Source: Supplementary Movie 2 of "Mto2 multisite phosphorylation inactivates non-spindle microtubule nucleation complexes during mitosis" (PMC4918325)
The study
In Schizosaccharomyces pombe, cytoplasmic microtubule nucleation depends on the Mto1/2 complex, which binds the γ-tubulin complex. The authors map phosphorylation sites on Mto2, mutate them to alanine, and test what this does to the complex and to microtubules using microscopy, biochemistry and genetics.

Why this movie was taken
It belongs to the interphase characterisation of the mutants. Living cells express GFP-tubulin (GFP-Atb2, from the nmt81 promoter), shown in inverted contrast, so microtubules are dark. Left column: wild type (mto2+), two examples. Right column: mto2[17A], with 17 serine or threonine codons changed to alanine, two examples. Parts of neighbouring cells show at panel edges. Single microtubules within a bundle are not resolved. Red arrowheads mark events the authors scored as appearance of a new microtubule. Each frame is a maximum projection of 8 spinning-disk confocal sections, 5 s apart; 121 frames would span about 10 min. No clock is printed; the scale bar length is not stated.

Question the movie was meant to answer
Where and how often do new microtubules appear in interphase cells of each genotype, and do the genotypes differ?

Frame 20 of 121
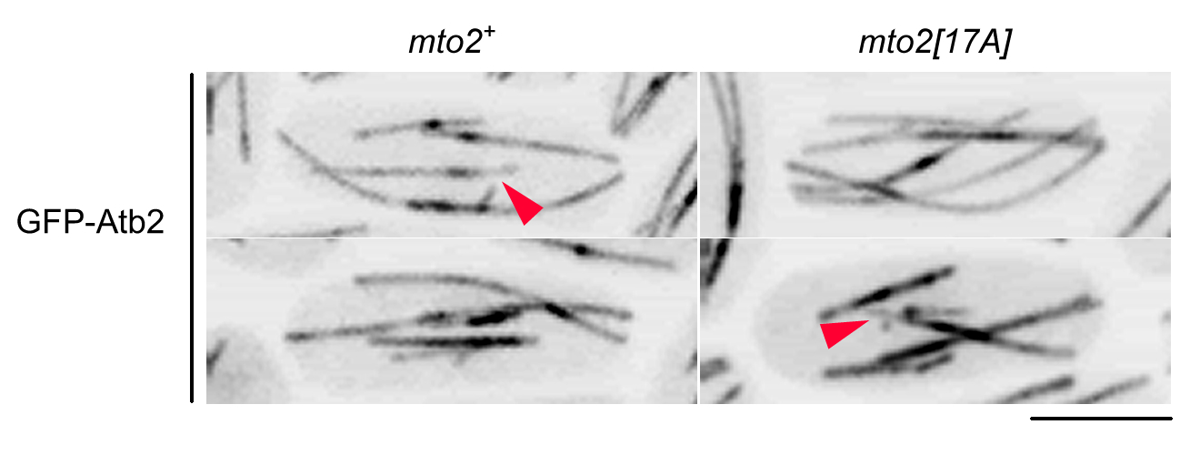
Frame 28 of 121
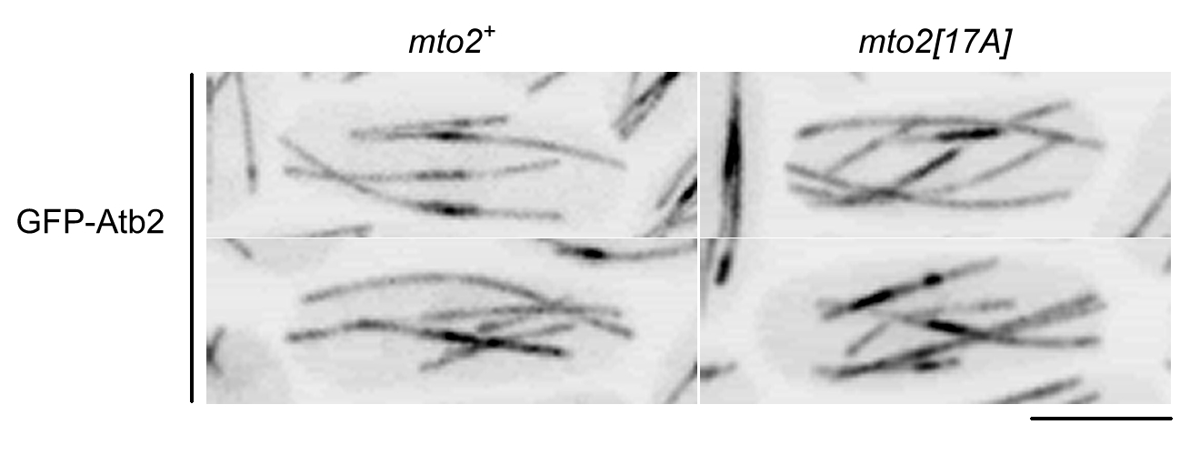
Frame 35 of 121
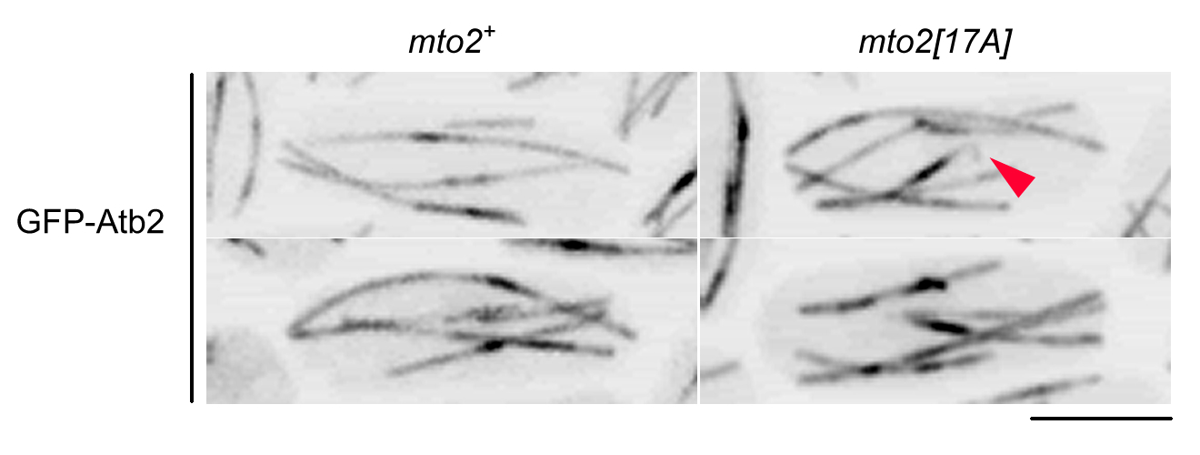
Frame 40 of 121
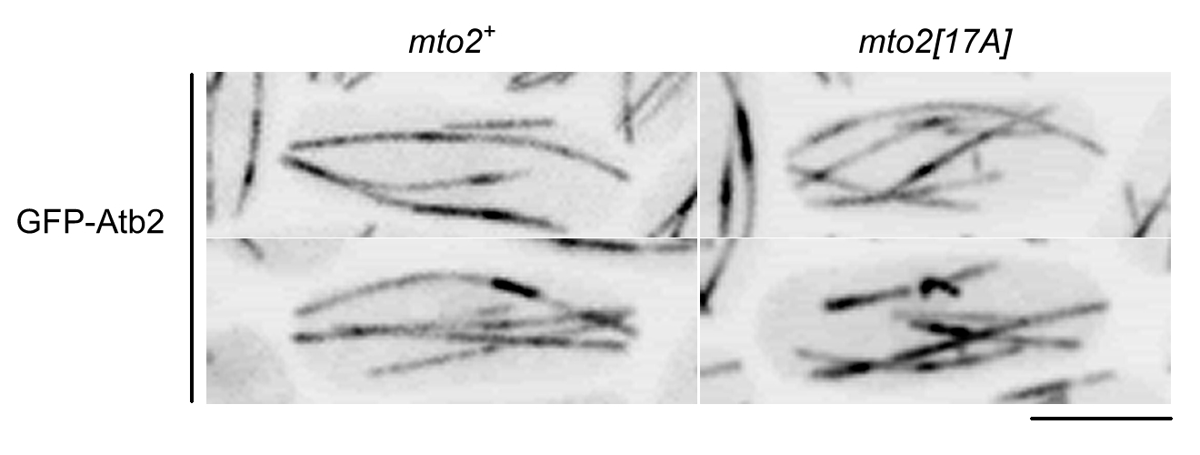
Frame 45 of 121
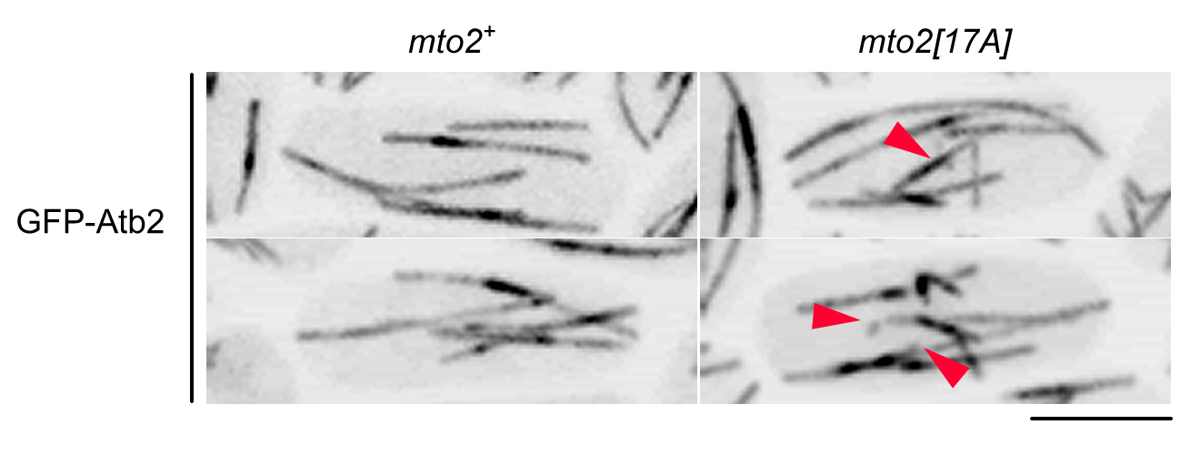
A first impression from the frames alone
Two scored microtubules arise minutes apart at nearly the same place and with the same orientation. The frames show a faint speck (frames 18-21) growing into a thin oblique rod (25-31) that is gone by about frame 35. A second dot then appears almost at the same position relative to the neighbouring bundles (42-45) and grows into a rod with the same slant (49-50). Later marks in this cell (steep branch at 90-95, dot at 113-121) have a similar position along the cell axis but differ across its width. The notes counted these separately as possible cytoplasmic events. Inference: one persistent site, such as a γ-tubulin/Mto1/2 focus on the nuclear envelope, at the spindle pole body or on the faint strand, may fire repeatedly. Alternatively, a sub-resolution remnant of the first microtubule was rescued. Either would change what counts as independent new nucleation in open cytoplasm.

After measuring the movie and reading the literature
Two microtubules start near one nuclear-edge spot
In one mutant yeast cell two short microtubules appeared two minutes apart about 0.3-0.4 µm from each other near what is probably the edge of the nucleus, and a pair that close is expected by chance about half the time among the seven or eight new microtubules in that cell.

The tests that would settle this cannot be run: the movie has no Mto1/2, nuclear-envelope or spindle-pole label and no z-stacks. What follows concerns one pair, 2 of 7 scored events, in 1 of 2 mto2[17A] cells.

The pair is real. The first microtubule starts as a speck in frames 18-20, is a rod by 25, leaves the strand in 33 and is gone in 35. The second appears in frames 43-44 and is a rod by 48. The first separate dots are 0.31 µm apart, and rods traced back to the strand are 0.40 µm apart, more than the fits scatter (scale inferred). The cell does not drift enough to explain this, though nuclear movement was not corrected. The slants differ by 10-20° at equal age, so 'same orientation' is only approximate.

Rescue of a remnant is disfavoured. Between the events nothing is seen, and artificial dots at 20% of the later dot's signal would have been found, those at 10% would not. A smaller seed remains possible.

The place is probably near the nuclear edge. A faint darker patch of nuclear size lies mid-cell, and 6 of 8 origins (one unscored) fall within about 0.35 µm of its fitted rim. Two do not, and event 2 itself is 0.32 µm outside. Calling the patch the nucleus is inference. Nucleation from discrete Mto1/2 sites on the nuclear envelope is already published.

Given nuclear-region nucleation, a pair this close is expected with probability 0.41-0.77. Figures against my reading: 0.10-0.14 if events could fall anywhere in the cell, 0.16-0.21 with a matching slant and 0.17-0.29 for consecutive events. These lean slightly towards one re-used site, but the pair was picked after the fact. In the other mto2[17A] cell the three origins, placed by eye, are at least 1.0 µm apart. The other two movies cannot test this.

The authors marked and counted both events. Their definition excludes breakage and nucleation on bundles but does not require open cytoplasm or independent sites, so even repeat firing would not invalidate the counts in Fig. 3d. What is left as new is one close pair, not distinguishable from chance. It is a real but ordinary example, and re-firing of one site stays untested.

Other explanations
1. One persistent Mto1/2 or γ-tubulin focus on the nuclear envelope fires twice (about 22%). For: 0.31-0.40 µm, near the resolution limit, and nuclear drift could account for the offset; stricter chance figures of 0.16-0.29; Mto1[9A1-NE] puncta are described as stable on the envelope. Against: offset beyond fit scatter; ordinary chance suffices; Mto1[bonsai] puncta stay on the minus ends of the microtubules they make. Not testable here without labelled complexes.

2. The spindle pole body fires twice (about 5%). No marker; no tubulin dot above about 15-20% of the event-2 dot between the events.

3. A remnant of the first microtubule is rescued (about 6%). Against: nothing above about 15-20% of the dot signal in frames 35-41, and the last fragment lies 10-14 px from the second dot. A smaller seed would be missed, so this is disfavoured, not excluded.

4. Branching from the strand tip (about 7%). For: both rods later meet the strand end (frames 30-32, 49-53), and event 1's first signal in 18-19 lies under the strand. Against: event 2's dot is separate from the strand in frames 43-45. Projection hides depth.

5. Display or compression artefact: rejected; both rods grow over many frames.

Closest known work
Nearest: PMC3989768 (opened, passages). It scores GFP-tubulin nucleation free in cytoplasm versus the nuclear-envelope region; Mto1[NE] cells have discrete envelope puncta and more than 2-fold more nucleation from the nuclear surface; bonsai puncta nucleate single microtubules and stay on minus ends. Same: nucleation at the nuclear surface from discrete complexes. Differs: other alleles. What is left as new: only one close, consecutive pair in one mto2[17A] cell, not distinguishable from chance.

PMC6008054 (opened, passages): Mto1 docks at nuclear pores; losing docking cuts nuclear-vicinity nucleation by about 90%; 5 s imaging for 100 s. No repeat-site analysis in passages read.

PMC2989437 (opened, passage): lists spindle pole body, nuclear-envelope and microtubule sites.

PMC10914512 (opened; search words gave no match): Mto2 phosphorylation.

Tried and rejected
Box-limited PCA for rod angle was contaminated by strand, bundles and arrowheads; replaced by ridge fits, whose frames 45-46 and 54-57 are also unreliable for event 2. Phase-correlation drift jumped where bundles crossed the windows; cell-edge position used instead. The first site-minimum trace was contaminated; replaced by DoG. My earlier remnant limit of a tenth of the dot was too strict: injection shows 15-20%. Single-profile nuclear edge was checked with a disc fit, which puts event 2 0.32 µm outside. Other movies cannot test interphase repeat nucleation.

